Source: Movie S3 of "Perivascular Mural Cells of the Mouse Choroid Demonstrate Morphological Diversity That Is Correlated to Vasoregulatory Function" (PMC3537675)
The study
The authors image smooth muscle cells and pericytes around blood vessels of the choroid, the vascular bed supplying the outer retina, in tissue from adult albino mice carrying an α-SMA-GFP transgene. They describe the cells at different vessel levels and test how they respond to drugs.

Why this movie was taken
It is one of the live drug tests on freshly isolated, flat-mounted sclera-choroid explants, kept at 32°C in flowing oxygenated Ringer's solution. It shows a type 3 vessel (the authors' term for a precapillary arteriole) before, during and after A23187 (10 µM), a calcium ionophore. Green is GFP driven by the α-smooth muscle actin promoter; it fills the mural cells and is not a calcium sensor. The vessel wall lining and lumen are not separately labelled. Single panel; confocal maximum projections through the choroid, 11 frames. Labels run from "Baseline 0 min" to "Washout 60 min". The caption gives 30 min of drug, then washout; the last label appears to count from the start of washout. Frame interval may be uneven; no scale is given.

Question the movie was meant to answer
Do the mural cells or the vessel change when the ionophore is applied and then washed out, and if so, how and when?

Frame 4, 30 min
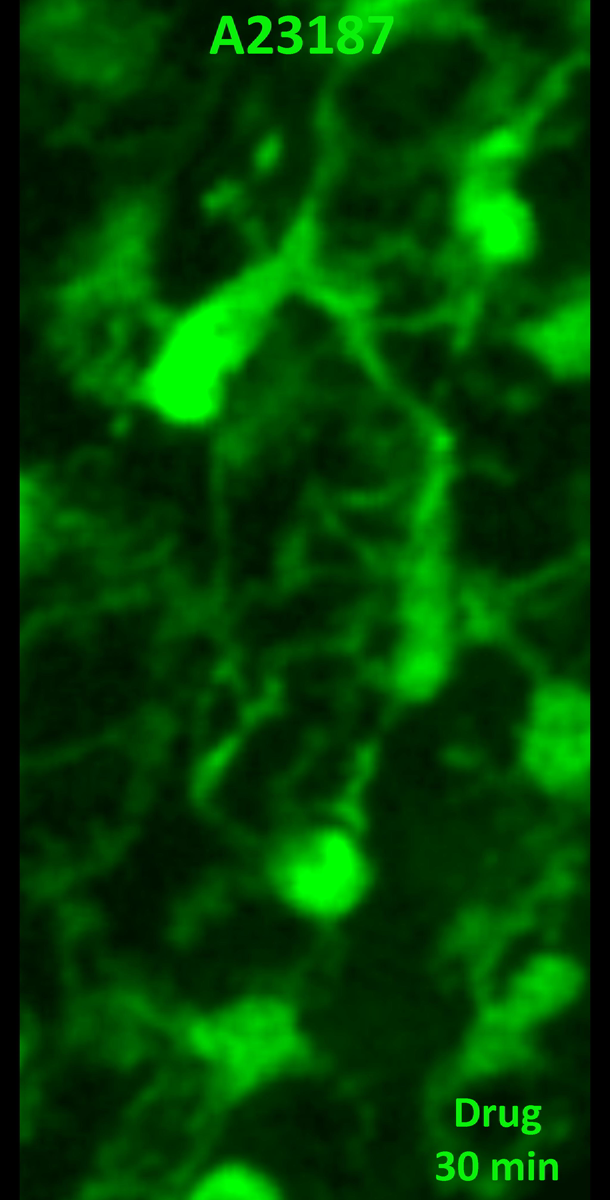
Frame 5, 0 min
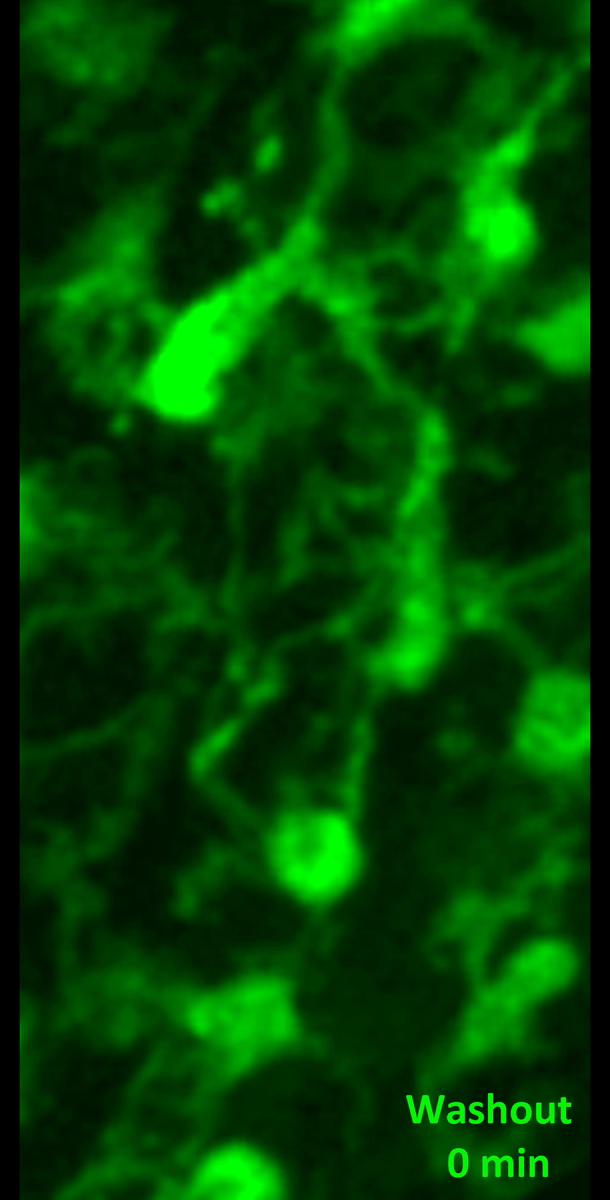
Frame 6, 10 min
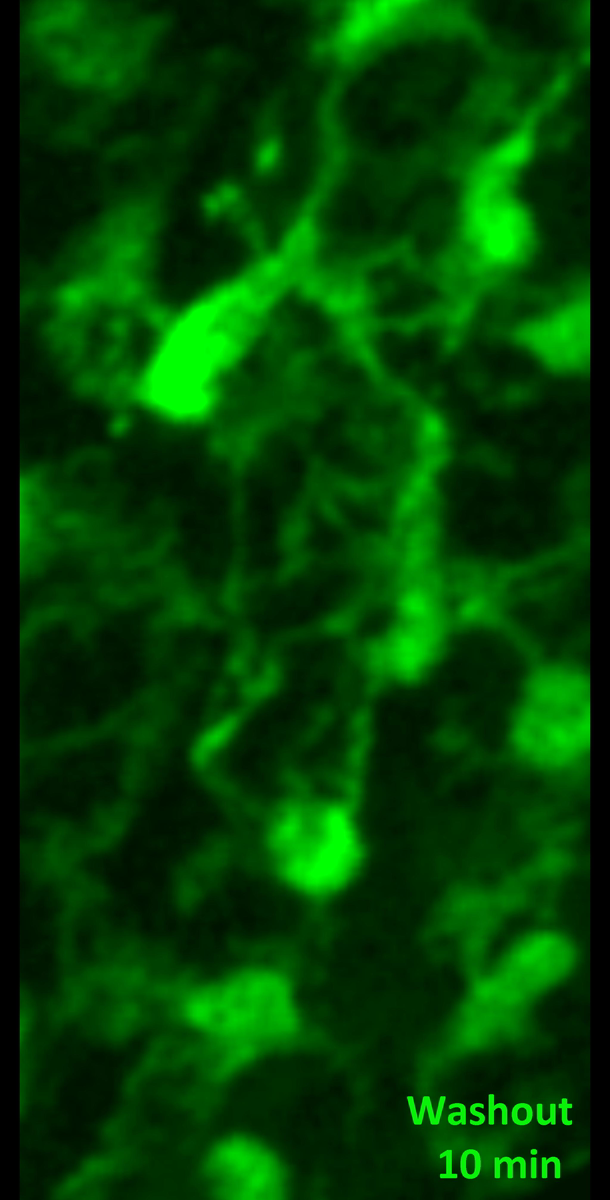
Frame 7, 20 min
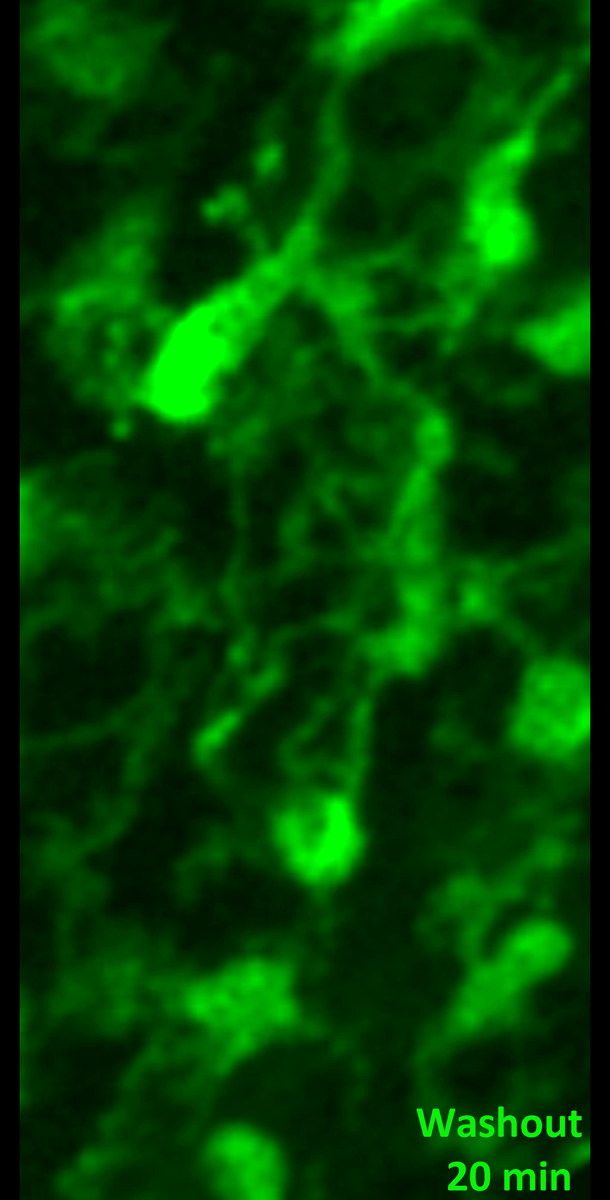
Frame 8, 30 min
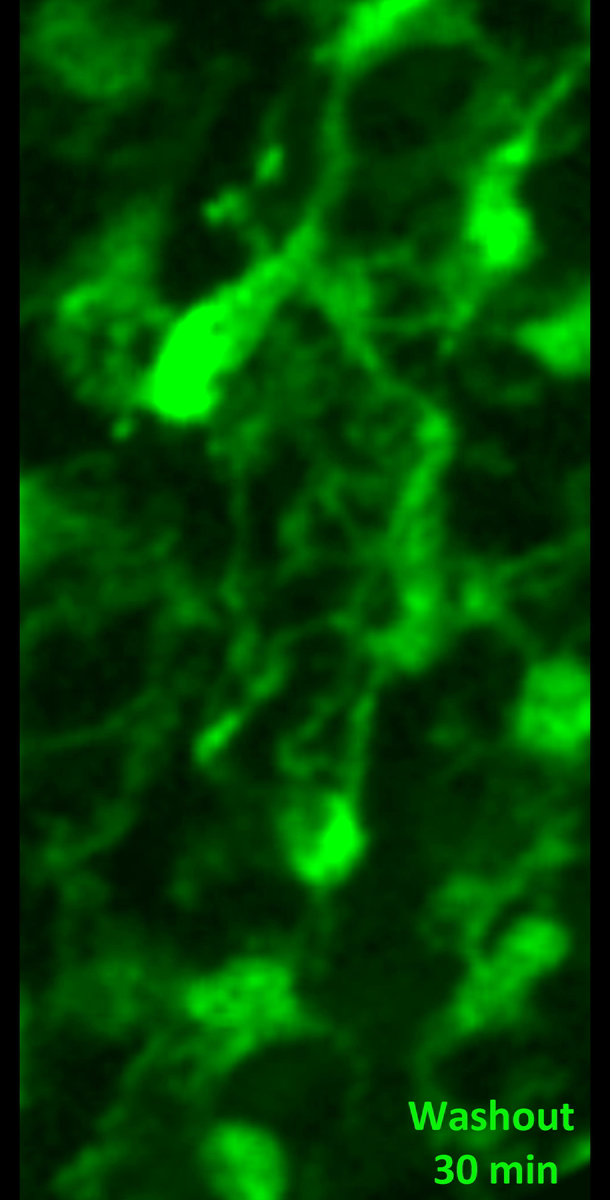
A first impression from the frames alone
One mural cell progressively loses GFP from one side, changing from a filled sphere to a ring and then a basal crescent. Seen: dimming begins on the side facing the forked cell at 30 min of drug, before the network shortens. A dim centre with a rim follows, then the rim on that side fades and a crescent remains. About 40% of the signal is lost with no matching gain elsewhere in the cell, while most neighbours stay filled. Inference: a growing vacuole, bleb or local leakage after calcium load could do this, as could the soma rolling around its attached strand. The ordered sphere-ring-crescent sequence resembles a space expanding inside the cell and then opening or clearing on one side.

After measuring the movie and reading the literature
One cell body fades from one side
After a calcium-raising drug, one round cell beside a small vessel at the back of the mouse eye faded from one side, but the faded edge partly came back once before fading again, so the cell may have tilted or moved in depth rather than emptied, and this movie cannot settle which.

Depth was never measured, so the central question cannot be closed: only flattened projections exist, from one cell in one A23187 movie, without a vehicle control.

Small choroidal vessels carry stellate mural cells with thin processes. Here one round soma, attached to several threads, loses much of its GFP image during 30 min of calcium ionophore and an hour of washout. The first reader saw a sphere become a ring and then a crescent, and suspected a space opening inside the cell.

The loss is real. Tracked with the moving tissue, the soma falls to 0.61 of its starting signal, probably an underestimate because it is saturated at baseline. Its upper-left quadrant falls 57%, its lower-right 18%, while two bright cells above stay at 0.94-0.97 and one to the right at 1.08. It is the most one-sided loss of 11 blobs in this movie, and exceeds every one of 58 in the endothelin and 66 in the BAPTA movie, which show mainly other vessel types.

The order is not quite as described. At 30 min of drug the upper-left rim drops from 221 to 136 and blurs. In the next frame it partly returns, to 174, with a sharp edge, and then fades to 85. Two other ways of measuring agree, as do 12 of 16 rays across that side. A rim that had simply been emptied should not return. One that tilted or changed depth could. The lower field also slides 29-44 px while the top barely moves, so the explant deforms, and no halo of released GFP appears.

Some results go against this reading. The inner part of the soma never recovers. None of six other cells shows the same drop and return, so drift of the whole stack is unlikely, and any movement was local. The attached thread shares the downward trend but not its steps (r=0.10), so I no longer use it as support. The Methods say stacks spanned the choroid, and a toy projection needs tilt or a cup-shaped cell.

I put local tilt or depth change at about 55%, an opening cavity at 20%, active reshaping at 12% and injury at 10%. The role of the drug is untested.

The paper reports vessel constriction here and plots vessel area; the passages and figures I read do not mention this cell. The nearest opened work finds retinal pericyte somata bulging from the vessel wall after ischaemia, without one-sided fading. What is left is a single-cell curiosity and a caution about reading soma brightness from projections.

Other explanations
1) Growing cavity or vacuole opening to one side, about 20%. Seen, for: inner signal falls throughout; rimmed dim centre at frames 5-7; confined to one cell; a toy off-centre cavity gives dent then crescent. Against: the rim dims first and then returns; a shallow notch at that place precedes the drug. Untested: no membrane dye or z-slices.
2) Injury or leakage after calcium load, about 10%. For: pericyte death under raised calcium/ischaemia is known (PMC9057602). Against: soluble GFP leaking out should dim the whole cell (established knowledge), yet the crescent still has saturated pixels at frame 11; no halo gain. Untested: no viability dye.
3) Active reshaping or contraction of the soma toward the right-hand strand, about 12%. For: soma narrows to 89x50 px; strand brightens in the gain map; PMC6701129 reports pericyte somata changing shape in ischaemia. Against: blurred edge and its temporary return.
4) Bleaching, display scaling or whole-frame focus, about 3%. Against: bright cells unchanged and lower-right edge sharp.

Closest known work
PMC6701129 (opened passages): nearest. Mouse retinal ischaemia in vivo; pericyte somata protrude from the vessel wall from 1 h and stay so after reperfusion, with shifted DsRed intensity distribution along the cell's axis, and calcium-linked constriction. Same: calcium-linked, lasting soma shape change in ocular mural cells. Differs: retina, ischaemia, outward bulging, no one-sided fading, ring or crescent. PMC9057602 (opened passages): pericyte calcium rise, constriction and propidium iodide-marked death in brain slices; no shape sequence. PMC3537675 (opened passages): same movie, vessel constriction only. PMC12202568 and PMC5749006 (not opened, abstracts only): cultured pericyte contraction before death; A23187 apoptosis in stellate cells. Left as new: only the shape sequence itself, in one cell, with cause unknown.

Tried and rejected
Fixed-disc chained tracking lost moving somata and falsely dimmed neighbours; replaced by template matching to frame 1. A crop starting at y=820 (a check area) truncated the cell; discarded. 'botright', small blob and late left-arm disc traces in a check track poorly and are not relied on. Thread-rim synchrony: tested and NOT supported, so withdrawn as evidence for depth; the left limb (28, 34, 16, 17, 20, 18, 8, 9, 7, 4, 9) drops at frame 3, one frame before the rim. General stack drift: not supported, 0 of 6 other cells. Bleaching, scaling, uniform defocus rejected. Even clipping of a closed sphere does not reproduce the shapes. No consecutive frames are identical.

